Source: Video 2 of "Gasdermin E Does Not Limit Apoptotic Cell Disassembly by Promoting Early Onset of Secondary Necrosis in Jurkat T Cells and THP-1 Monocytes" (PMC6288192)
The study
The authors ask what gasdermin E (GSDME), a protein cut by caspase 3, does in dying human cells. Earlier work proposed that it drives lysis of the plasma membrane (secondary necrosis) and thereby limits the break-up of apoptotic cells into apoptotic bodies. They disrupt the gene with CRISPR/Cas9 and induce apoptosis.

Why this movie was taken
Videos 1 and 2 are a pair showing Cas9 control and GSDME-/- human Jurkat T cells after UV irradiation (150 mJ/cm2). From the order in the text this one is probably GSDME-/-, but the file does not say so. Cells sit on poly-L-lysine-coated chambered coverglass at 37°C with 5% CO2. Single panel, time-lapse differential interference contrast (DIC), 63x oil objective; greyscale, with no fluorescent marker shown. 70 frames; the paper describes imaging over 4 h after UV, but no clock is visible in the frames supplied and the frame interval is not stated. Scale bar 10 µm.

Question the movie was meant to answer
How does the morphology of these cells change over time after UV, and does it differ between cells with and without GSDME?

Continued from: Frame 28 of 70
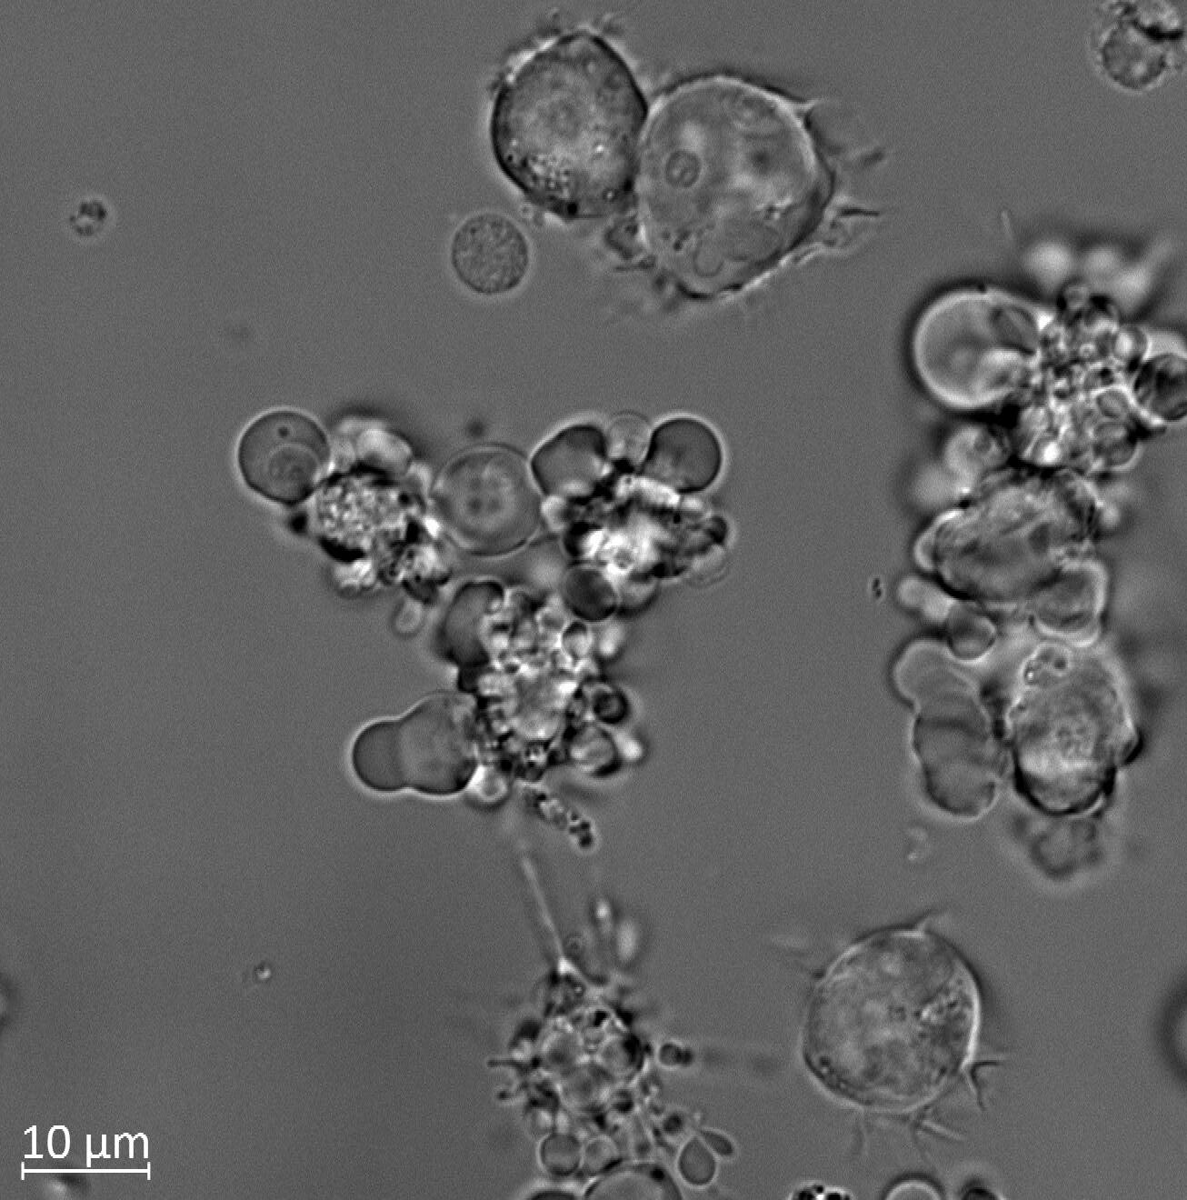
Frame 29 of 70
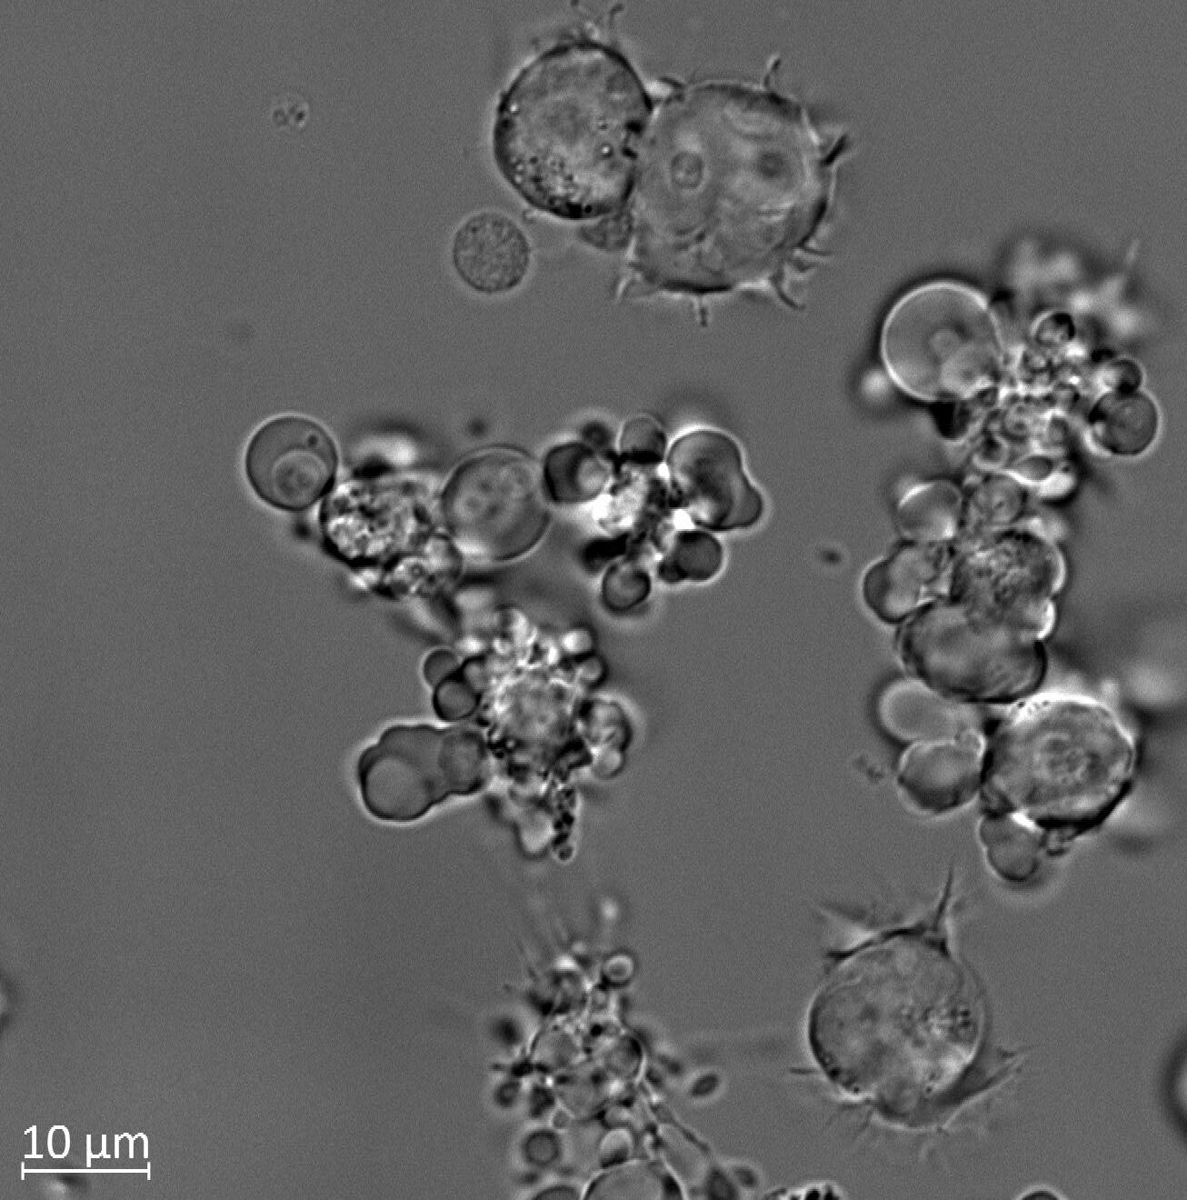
The middle stacked Jurkat cell is still redistributing its contents violently. Its single broad body has become a granular core about 8 µm wide, with a smooth lobe about 11 µm across beneath it and smaller lobes around it. The cortex probably contracts around the organelle-rich centre, perhaps including the nucleus, and drives more fluid cytoplasm into a few large blebs. The lower stacked cell's creased lobe now appears as two rounded lobes, one paler than the other, beside a rounder body with a new bleb below it, so this cell is also still remodelling.

The upper central cell has moved closer to fragmentation, with smooth, dense lobes about 4 to 7 µm wide radiating from a small core, though rotation may exaggerate the change. Separation is not evident. The lowest cell's beaded strand now looks longer, again consistent with drawn-out fragments.

The old pale bubble, still 9 to 10 µm wide, neither swells nor bursts, and no whole cell has visibly lysed. The upper pair and lower right cell still extend spikes, so they have not entered execution.

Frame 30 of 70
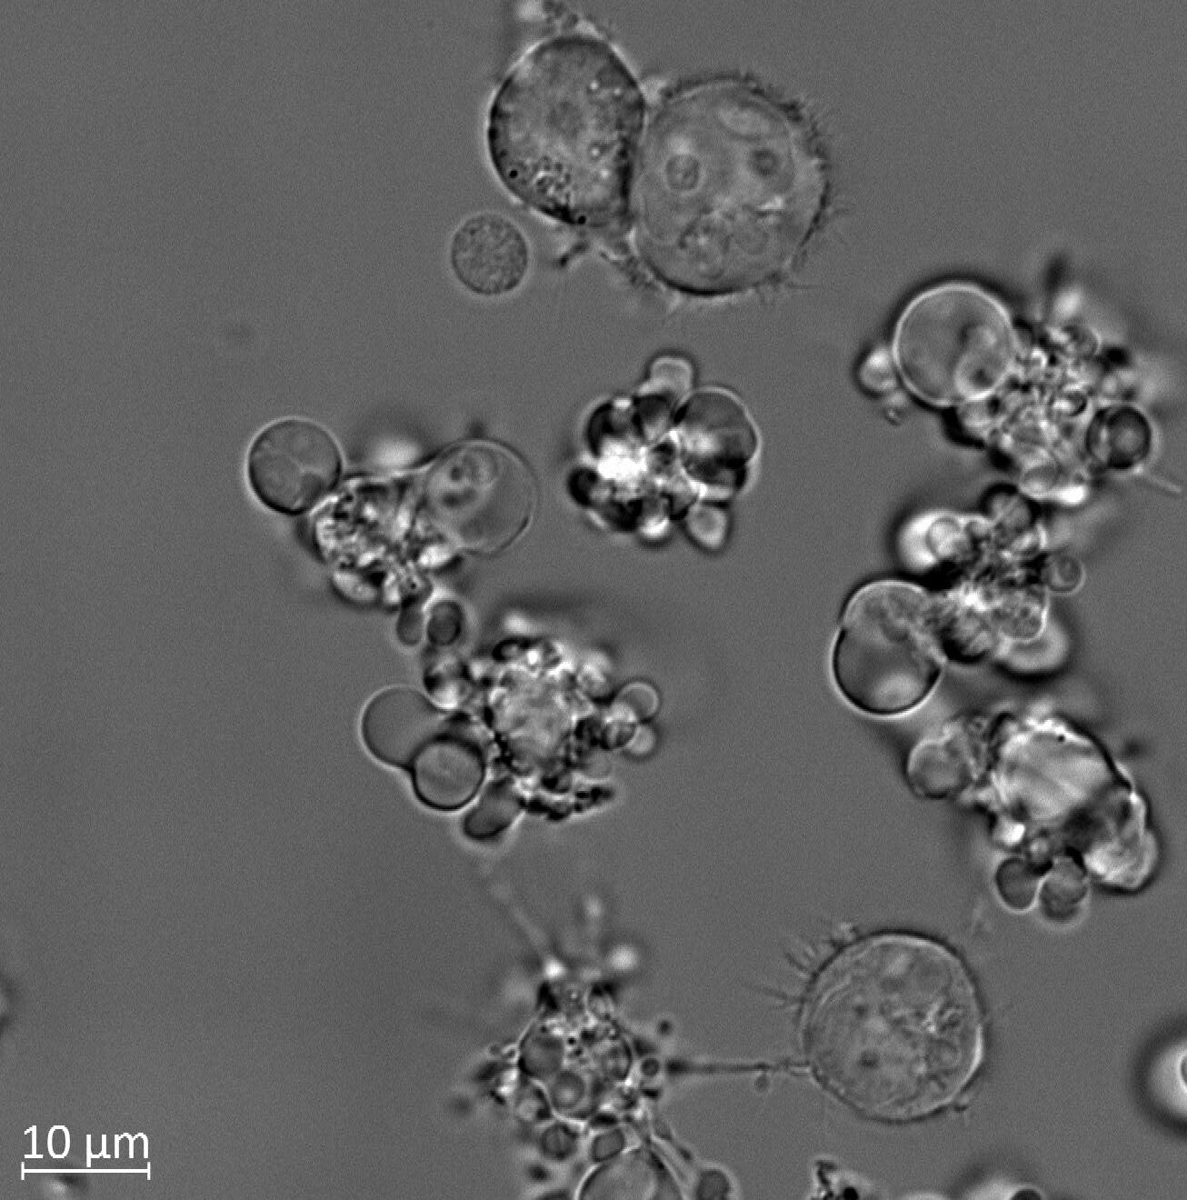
The middle stacked Jurkat cell has gone from bulky remodelling to strongly unequal division of its contents. Its broad body is now a tight cluster of small, organelle-rich lobes, with one smooth lobe, roughly 8 by 10 µm, bulging to the side through a narrower neck. Cortical contraction has probably pushed fluid cytoplasm into a weak stretch of membrane, as may have happened in the top stacked cell. The lower stacked cell keeps exchanging blebs.

The lower central cell's bubble now appears as two rounded compartments, one nearly as pale as the medium, so the dilution reading I weakened at frame 28 is plausible again. A lobe of the left-hand cell has also paled around its inclusions. Both keep their outlines, so local water entry or leakage is possible, though focus affects DIC contrast.

The right-hand cell of the upper pair and the lower right cell show short fringes instead of long spikes and sheets. This may be pre-blebbing rounding, or partly a focus shift. A strand from the lowest cell now reaches the latter.

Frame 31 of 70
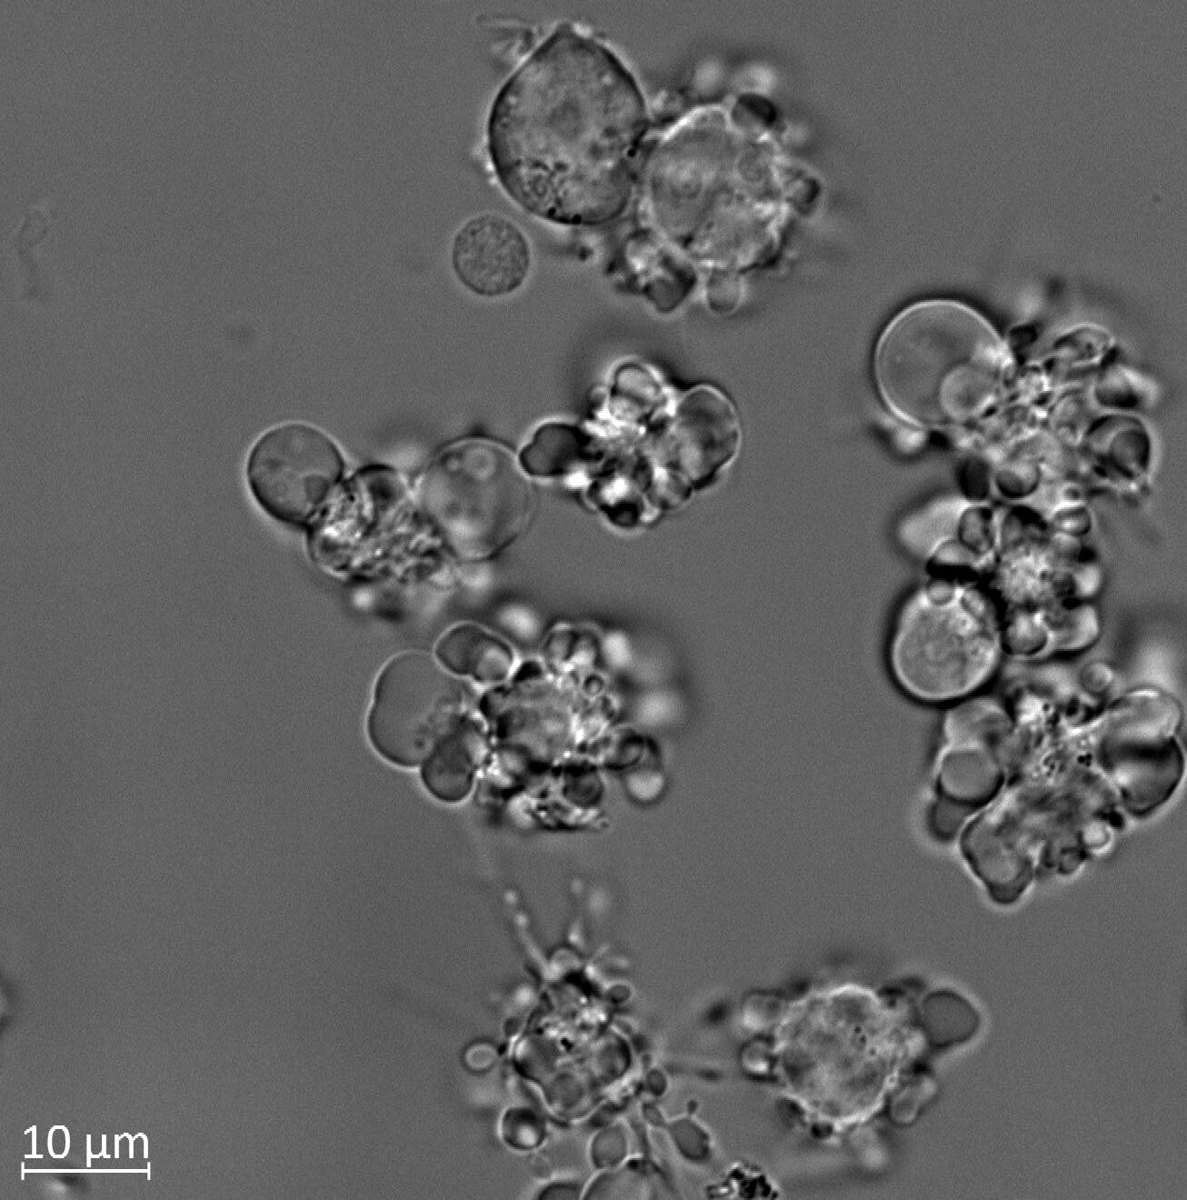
The last spiky Jurkat cells but one have now entered execution: the right-hand cell of the upper pair and the lower right cell both begin blebbing within this interval. Their bodies contract from roughly 15 to 11 µm wide, and rounded blebs replace the fringes. Frame 30's short fringes were therefore probably pre-blebbing rounding rather than a focus shift. A faint nucleolus-like body persists in the upper cell, again suggesting that cortical contraction precedes obvious nuclear breakdown. Only the left-hand cell of the upper pair remains unblebbed, with a few spikes at its tip.

The middle stacked cell's large lobe has rounded into a granular sphere about 8 µm wide and its broad neck is no longer evident. It may be pinching off, though a hidden connection is possible. The lower stacked cell again redistributes into broad lobes on both sides.

The pale bubbles of the top stacked and left-hand cells keep their outlines, so even the early deaths show no whole-cell lysis, which still does not settle GSDME status.

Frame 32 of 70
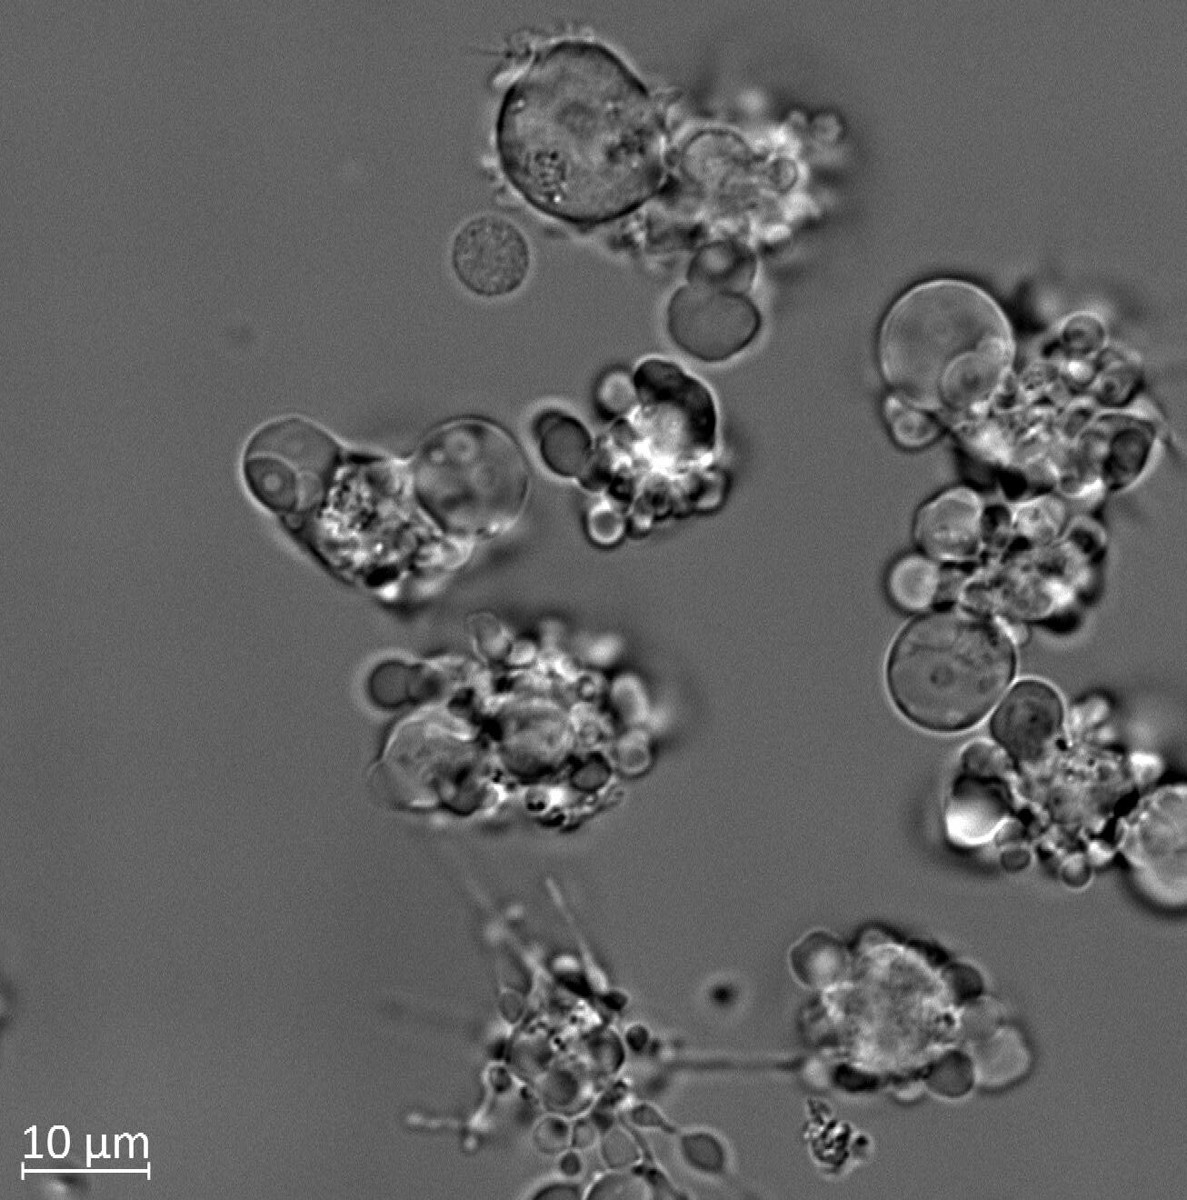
The middle stacked Jurkat cell's side sphere has expanded from about 8 to 10 µm and paled toward the medium, leaving sparse strands and inclusions inside. If it is spherical, its volume nearly doubled, though its outline is now sharper, so focus may exaggerate this. Water entry is the likeliest cause, but cytoplasm arriving through a hidden neck is possible. The membrane remains continuous.

The lower stacked cell has contracted to a granular core with dense lobes around it. The right-hand cell of the upper pair has become a ragged cluster and pushed out a smooth, two-compartment bleb about 7 µm wide, while its left-hand partner has lost its pointed tip and rounded, probably nearing execution.

The lowest cell extends new beaded strands, and a straight tether still reaches the lower right cell. A teardrop-shaped body clearly hangs on a thin stalk, so some fragments I called detached at frame 27 may have been tethered. Whole-cell lysis is still not evident.

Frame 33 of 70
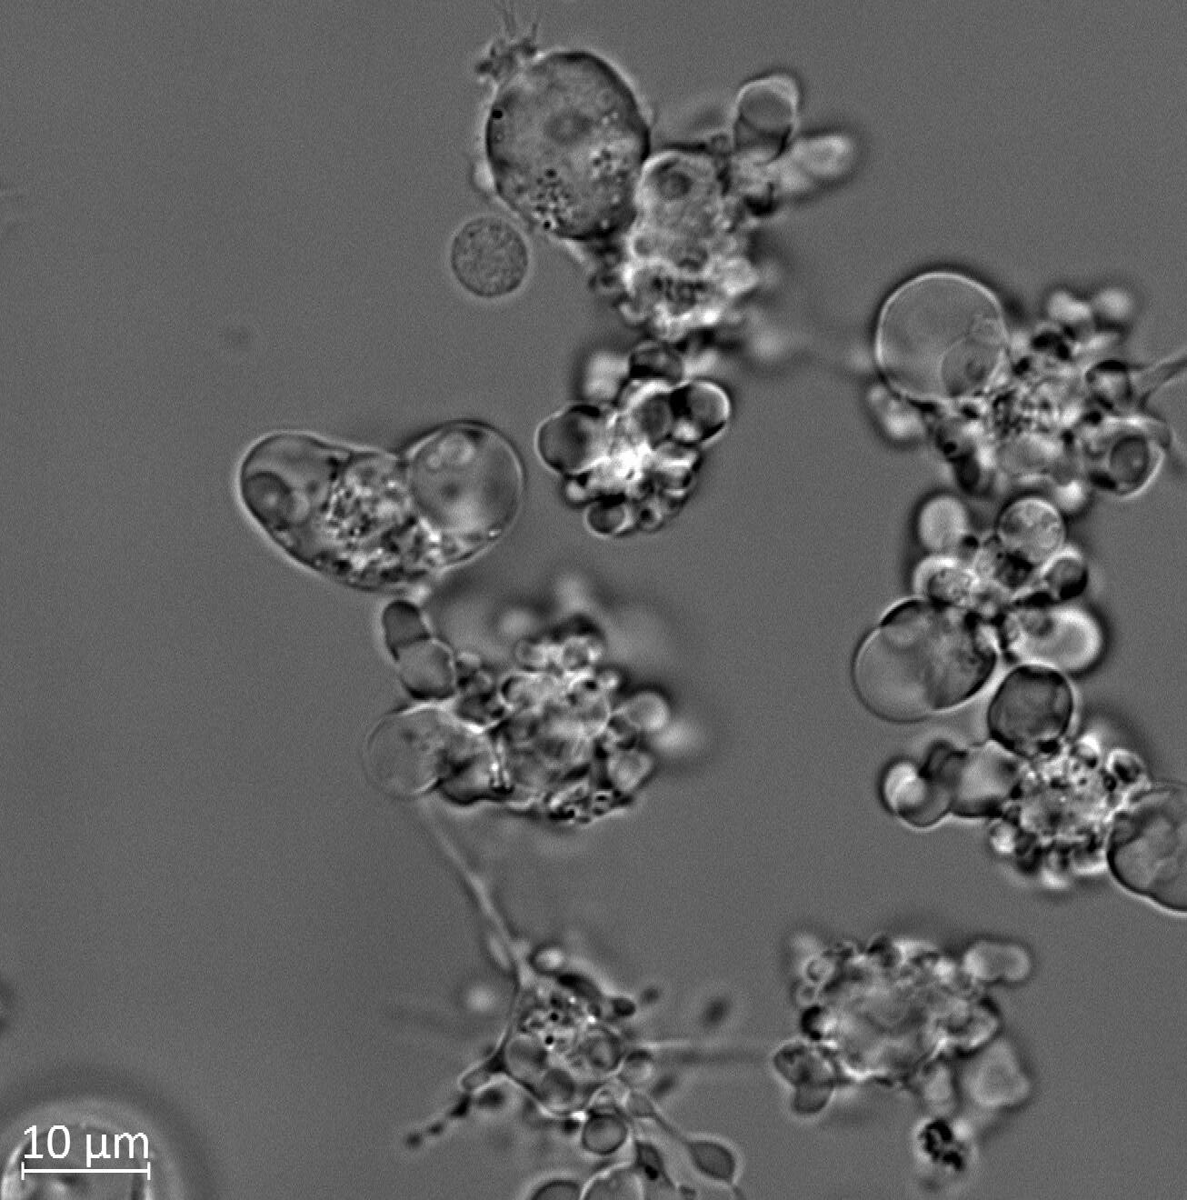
The left-hand Jurkat cell may be taking the first step from fragmentation toward whole-cell swelling. Its left lobe, separate from an angular, contracted core at frame 32, now runs into the body under one smooth membrane, with clear space opening beside the granular core. Its overall span stays near 22 µm, so fluid probably entered the body, or a bleb merged back as cortical tension failed; rotation could contribute. The right bubble keeps its own boundary, and lysis is not evident.

The middle stacked cell's sphere, now about 11 µm wide, holds dense material on one side and pale fluid on the other. Contents arriving through a hidden neck, or an overlapping lobe, therefore fit better than the simple dilution I favoured.

Younger deaths keep remodelling: the right-hand cell of the upper pair has lost its two-compartment bleb and bears new ones on the opposite side. Its partner is still unblebbed, with spikes and a nucleolus. The lowest cell's strand now appears to reach the lower central cell, about 15 µm away.

